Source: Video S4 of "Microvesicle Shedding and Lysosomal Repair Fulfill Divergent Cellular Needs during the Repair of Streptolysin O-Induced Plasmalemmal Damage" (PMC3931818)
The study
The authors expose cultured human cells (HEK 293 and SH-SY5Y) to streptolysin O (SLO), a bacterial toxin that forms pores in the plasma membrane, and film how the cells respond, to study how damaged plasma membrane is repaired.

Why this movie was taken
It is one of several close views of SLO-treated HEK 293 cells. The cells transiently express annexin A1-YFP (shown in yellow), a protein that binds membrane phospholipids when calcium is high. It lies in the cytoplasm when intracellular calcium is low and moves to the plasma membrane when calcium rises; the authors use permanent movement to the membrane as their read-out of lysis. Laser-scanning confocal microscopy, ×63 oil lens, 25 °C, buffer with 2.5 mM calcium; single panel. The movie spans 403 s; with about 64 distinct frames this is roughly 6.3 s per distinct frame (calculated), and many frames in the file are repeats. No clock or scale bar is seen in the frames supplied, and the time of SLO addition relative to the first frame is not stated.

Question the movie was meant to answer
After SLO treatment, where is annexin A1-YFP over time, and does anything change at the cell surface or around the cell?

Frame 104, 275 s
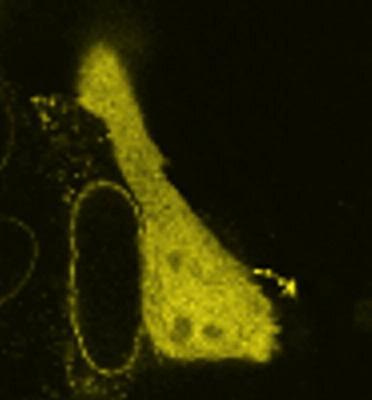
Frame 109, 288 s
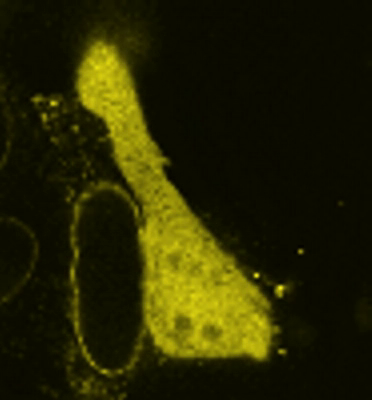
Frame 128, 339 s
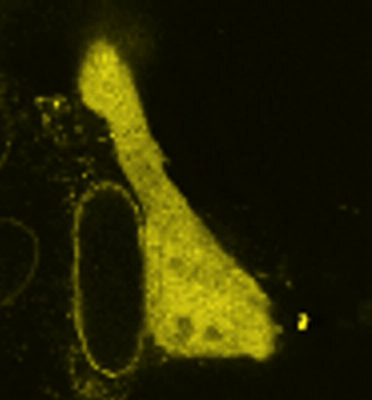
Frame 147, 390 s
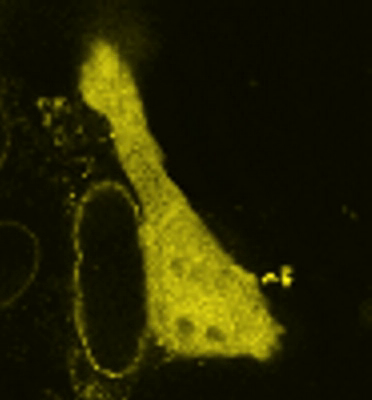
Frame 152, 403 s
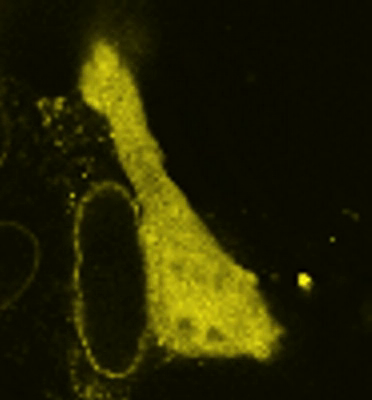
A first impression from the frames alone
Compact annexin-rich bodies lie apart from the cell twice; the first separation is followed by the strand's return. Seen: at 339 s and again at 403 s a bright compact body lies off the flank with no clear connection. In both cases the bright base and stalk leave view as well. After the first, a broken line of beads (355 s) and then a continuous stalk (363-368 s) are seen at the old site. Inference: if only the head had been shed, the base might be expected to stay visible, so joint loss of base and stalk favours a strand tilted out of the section. The alternative is real shedding followed by a new strand or new annexin loading at the same site, which would mean repeated shedding from one hotspot. The movie ends before the second case can be tested.

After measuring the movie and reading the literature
A gap beside a strand need not mean release
Beside a toxin-treated cell, a bright bead looks cut loose in single images, but in two of three such moments a strand was touching the cell again in the next image, so one flat image cannot show whether the bead was released.

Whether the compact bodies at 339 and 403 s were released cannot be settled here: that needs a z-stack, a membrane dye or faster imaging, and none exists. All counts below come from one strand on one cell.

Cells attacked by SLO are thought to remove pores by gathering damaged membrane with annexins and shedding it. Here one HEK 293 cell grows an annexin-bright strand from its flank at about 69 s, and the strand changes shape in nearly every frame.

Both flagged bodies are real: they saturate the display over a background of 11 and lie 18 and 37 pixels from the cell. But a separate body is common. It appears in 20 of 64 distinct frames, and in 13 of these the base spot is plainly bright. Only four frames, in three episodes, lack a bright base: 339, 384 and 395-403 s. In two of the three, a strand lies at the cell in the next distinct frame (344 and 390 s). The third runs to the end of the movie with a widening gap.

At 339 s the stalk was probably out of focus, not lost (about 80%). Faint beads mark its course, it is bright 6 s later, and neither cell brightness nor a neighbouring outline shifts. The body is another matter. It stays unjoined in all three frames in which it is seen and then disappears, so whether it was still attached is about even. The first reader joined these two questions; the pixels separate them. Return of the stalk does not show return of the body.

The reader also argued that shedding of a head alone should leave the base visible. At 147-160 s a head separates and vanishes while the base stays bright, and a long strand is back by 203 s. This is one candidate for shedding and regrowth, but a blurred patch at 184 s suggests a strand out of focus. Base brightness is itself a poor marker, since it is low in several frames with a strand beside the cell.

Among four other SLO movies only S1 showed comparable edge strands. S3 shows a rounded bud that blurs and drifts away. The DTT-only S2 showed no such strand in the frames viewed. Reconnection after a gap was tested in none of them.

The source paper shows this cell in Fig. 3, with the final body as its 900 s panel, calls the event release, and says nanotube swellings may pinch off or stay attached. Continued annexin shedding from one wound is also in print (PMC11398502). What is left is a caution: for this strand, a gap in one confocal plane was followed by a strand at the cell in two of three cases.

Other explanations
1. Head shed from a stalk that stays (about 40% for the 339-352 s body). For: body and stalk visible together but unjoined at 344 and 352 s; body then lost. Against: no free body is tracked away; in-plane view only. In S3, which the authors call release, the bud blurs and drifts off while the cell edge stays.

2. Whole strand released, then a new strand or new annexin at the same site within 6 s. For 339 s about 7%: dim beads persist. For 384 s not excluded. For 395-403 s plausible; no return is seen.

3. Shedding with regrowth, best at 139-203 s (1 event): head apart at 147-152 s, gone at 160 s with the base bright (band peak 189-238), long strand again by 203 s. Against: a faint blurred patch near (276,272) at 184 s suggests strand out of focus rather than absent.

4. Raster-scan motion can break a moving thread into beads. Not tested; could contribute to gaps.

5. Stage or focus jump: cell mean 147.3 to 147.3 and neighbouring outline 68.7 to 68.2 from 331 to 339 s. The brightness step is at 267-280 s, before both flagged events.

6. Passing particle: possible for small dots (133, 235, 243 s); not excluded for the 339 s body.

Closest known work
Nearest: PMC3931818 (source, opened): same cell and same final body, presented as shedding, and already notes that swellings may stay attached. Left as new: only the count of gaps that are followed by a strand at the cell (2 of 3 episodes).
PMC11398502 (opened, matched passages): annexin A2 vesicles leave a laser wound for 5-10 min, sometimes after filopodia-like annexin structures. So continued shedding from one damage site is known; it differs in injury and annexin, and no reversible gap was seen in the passages read.
PMC6627088 (opened, matched passages): nanotubes with gondola-like swellings and tip vesicles that may detach; no toxin or annexin.
PMC8448080 (opened, matched passages): review of vesicles shed from protrusion tips and pearling fibres.
PMC12847973 (opened, matched passages): SLO, aerolysin and candidalysin repair; no waving strand in the passages read.
PMC7018976 (abstract opening only): model of beaded nanotubes.

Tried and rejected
Summed strand intensity as a test of lost mass: from 75 s it ranges from about 1,500 (160 s) to 63,000 units (248 s), and 12,000-33,000 at 358-384 s is no lower than 14,000-22,000 at 312-326 s, before the event; it cannot date scission.
Base brightness as a test of attachment: the outside-edge zone missed bright bases inside the cell mask at 83-115 s. The second band reads 136-144 in the four baseless frames against 105-114 at nearby edge, so it does not prove the base absent, and it reads as low as 94-117 in several frames with a strand beside the cell (for example 230-243, 280, 331 s). Base loss is weak evidence either way.
Whole-field particle counts, control only: S1 rises from 1.4 to 13.0 objects per frame, S2 stays at 0-1.7; fields differ in cells and brightness.
Body displacement (about 7 then 22 px between frames) does not separate free diffusion from a flexible tether.

